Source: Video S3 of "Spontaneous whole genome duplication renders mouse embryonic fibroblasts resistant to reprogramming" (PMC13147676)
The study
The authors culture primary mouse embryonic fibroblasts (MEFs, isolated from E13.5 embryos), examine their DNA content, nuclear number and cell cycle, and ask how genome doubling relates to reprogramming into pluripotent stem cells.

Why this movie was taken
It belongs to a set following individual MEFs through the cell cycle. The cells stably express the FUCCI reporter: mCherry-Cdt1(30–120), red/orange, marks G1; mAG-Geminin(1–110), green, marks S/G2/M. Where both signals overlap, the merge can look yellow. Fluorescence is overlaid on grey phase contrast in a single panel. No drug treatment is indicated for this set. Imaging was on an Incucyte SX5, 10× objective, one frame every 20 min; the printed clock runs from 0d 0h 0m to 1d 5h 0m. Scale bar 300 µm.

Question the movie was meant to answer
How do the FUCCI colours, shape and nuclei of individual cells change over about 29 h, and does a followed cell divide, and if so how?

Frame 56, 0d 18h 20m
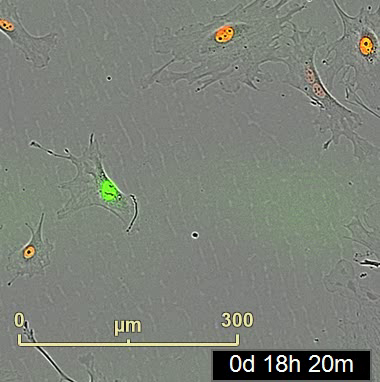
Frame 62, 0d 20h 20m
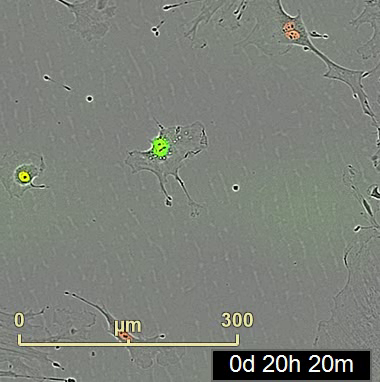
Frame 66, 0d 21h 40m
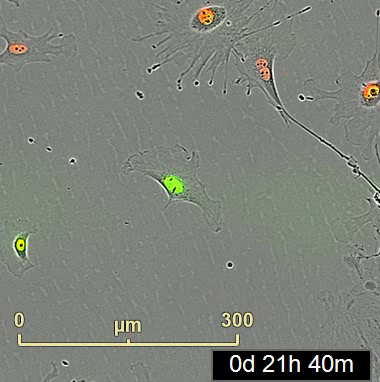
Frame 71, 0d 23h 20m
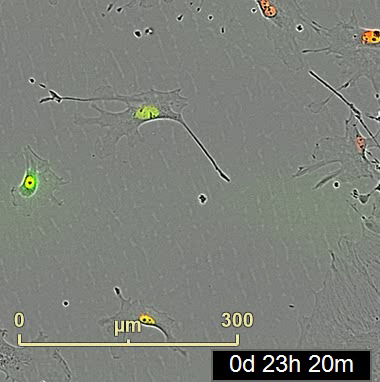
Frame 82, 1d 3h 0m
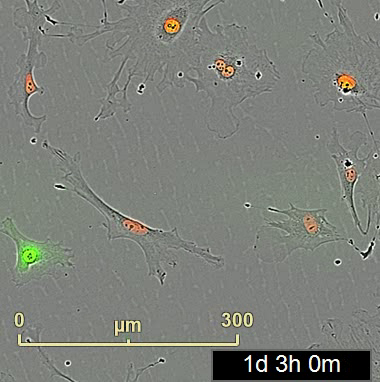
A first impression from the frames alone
Cdt1 reporter returns about three hours before Geminin is lost, in two separate steps. Seen: Cdt1 climbs in small steps from about 20 h while Geminin stays strong; Geminin then collapses within about an hour (frames 70 to 73). The gradual first step and switch-like second step suggest two thresholds rather than one event. The side cell showed no Cdt1 return before dividing, and neither did the daughter before rounding. Established: Cdk activity supports Skp2-mediated Cdt1 turnover and restrains Cdh1. Inference: Cdk activity falls slowly, freeing Cdt1 first and reactivating APC/C-Cdh1 later. A late-G2 Cdt1 rise could therefore warn of mitotic skipping hours ahead.

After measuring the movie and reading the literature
G1 marker returns before a skipped division
In the one mouse fibroblast seen to skip division (1 of 1), the red G1 marker began to return about three hours before the green S/G2/M marker visibly collapsed, while three traced cells that did enter mitosis (0 of 3) showed no comparable return.

Limits first. This is one skipping cell, seen in a display overlay with clipped green. No raw channels, Cdk sensor, Skp2 or p21 readout, or DNA measurement of this cell is available, and no second skip was identified in five other movies.

The central fibroblast passes from red G1 through yellow to green, stays spread with one nucleus, and becomes red again without rounding. The paper prints this movie as its endoreplication example in Fig. 1E, with stills at 18h20 (green) and 23h20 (yellow). The events between those stills are the subject here.

The first reader said that the G1 reporter returns before the S/G2/M reporter is lost. In this cell (1 of 1) the pixels agree. Nuclear red was flat for hours (127.2 ± 2.2), crept up from 19h00, stepped to 152 at 20h00, paused, and reached 176 by 23h00. Green then fell from 252 to 147 in three frames. The lead over visible collapse is about 3 h. The red step is not a frame-wide shift, and neither stage position nor nuclear contraction accounts for it.

Three cells that entered mitosis, in two movies, were traced through their green phase. None (0 of 3) showed a comparable rise: final 4 h gains were 4.2, 2.1 and 7.8, against 25.1 in the skipping cell. One of them, in MOESM4, did drift up slightly before rounding. The daughter and side cell of the main movie also show no return, but their traces are short or change late. One against three is a contrast, not a predictor.

The claim of strong Geminin is weaker. Unclipped green dipped by about a third from its peak just when red stepped up, then recovered, and averaged its long baseline over the last 4 h. Some hidden early decline remains possible, so 'two separate steps' is true of the display and unproved for the proteins.

The cause is untested. A slow fall of Cdk activity, freeing Cdt1 first and APC/C-Cdh1 later, fits published work. So does one trigger: weak APC/C-Cdh1 activity removing Skp2 while Geminin falls unseen.

The nearest paper opened, PMC3277280, filmed green-to-red conversion without mitosis in 2011 with the same Cdt1 degron. The cyclin E study used a Cdt1 reporter already high in G2. What is left as new is the order and the 3 h lead in one undrugged cell; I found neither in the source text, Figs 1 and 3, Fig. S3 or the supplement text. Unclipped traces of many skipping and dividing cells would settle it.

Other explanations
(1) Single trigger with clipped green: weak APC/C-Cdh1 at about 20 h removes Skp2 (a known Cdh1 substrate), stabilising Cdt1, while Geminin falls unseen above the ceiling. For: saturation; unclipped green dips at frames 61-63. Against: it recovers, and averages the long baseline over the last 4 h. Not separable here; about 0.35-0.4.
(2) Ordinary kinetics: slow mCherry build-up, fast Geminin destruction. For: red keeps ramping smoothly through green loss. Against: slow maturation delays red, so it would shrink the lead. About 0.1 as the whole cause.
(3) Display crosstalk or scaling. Against: equally green nuclei stay at R 116-144; no frame-wide shift. About 0.04.
(4) A mitosis missed between frames. Against: 20 min sampling, spread cell and one nucleus in every frame viewed. About 0.01.
(5) Late-G2 red in every cell. Against: 0 of 3 traced cells, though MOESM4 shows a small late drift. About 0.05.

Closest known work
NEAREST: PMC3277280 (opened): mCherry-hCdt1(30/120)/mVenus-hGem(1/110) in NMuMG cells with etoposide or a Cdk4 inhibitor. Same: green-to-red conversion without mitosis, same Cdt1 degron, every 22.5 min. Differs: drug-induced; no lead of red over green loss in the passages read (its supplementary movies were not seen and may contain it).
PMC7619399 (opened): cyclin E-induced mitotic bypass by FUCCI, p53/p21/Wee1 to APC/C-Cdh1. Differs: Fucci(CA), with Cdt1 already high in G2, so this order cannot be seen; geminin loss about 2-8 h.
PMC10338338 (opened): gradual CDK2 loss and premature APC/C reactivation in S/G2, measured. Differs: mitogen or CDK4/6 inhibition; no Cdt1 reporter in the passages read.
PMC12316910 (abstract only): G2-to-G1 collapse begun by p21-mediated CDK2 inhibition, made irreversible by cyclin A and B destruction, close to the reader's model. PMC5418196 (abstract only): residual Cdk1/2 activity before G2 exit.
LEFT AS NEW: only the order and about 3 h lead of this Cdt1 reporter in one undrugged fibroblast.

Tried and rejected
Rejected: frame-wide exposure or medium-change jump; stage position; nuclear shrinkage as the sole cause of the red step. Inconclusive: recovering unclipped Geminin from dark pixels, edge ring and summed green. Tracking errors found and removed: in a check the right MOESM3 cell slipped to an orange neighbour (its printed rise to R 252 is false; retraced), and frames 31 and 34 of a check picked other nuclei. Could not be run: raw channels, Cdk, Skp2 or p21 readouts, DNA content, further skipping cells, Videos S9-S10.

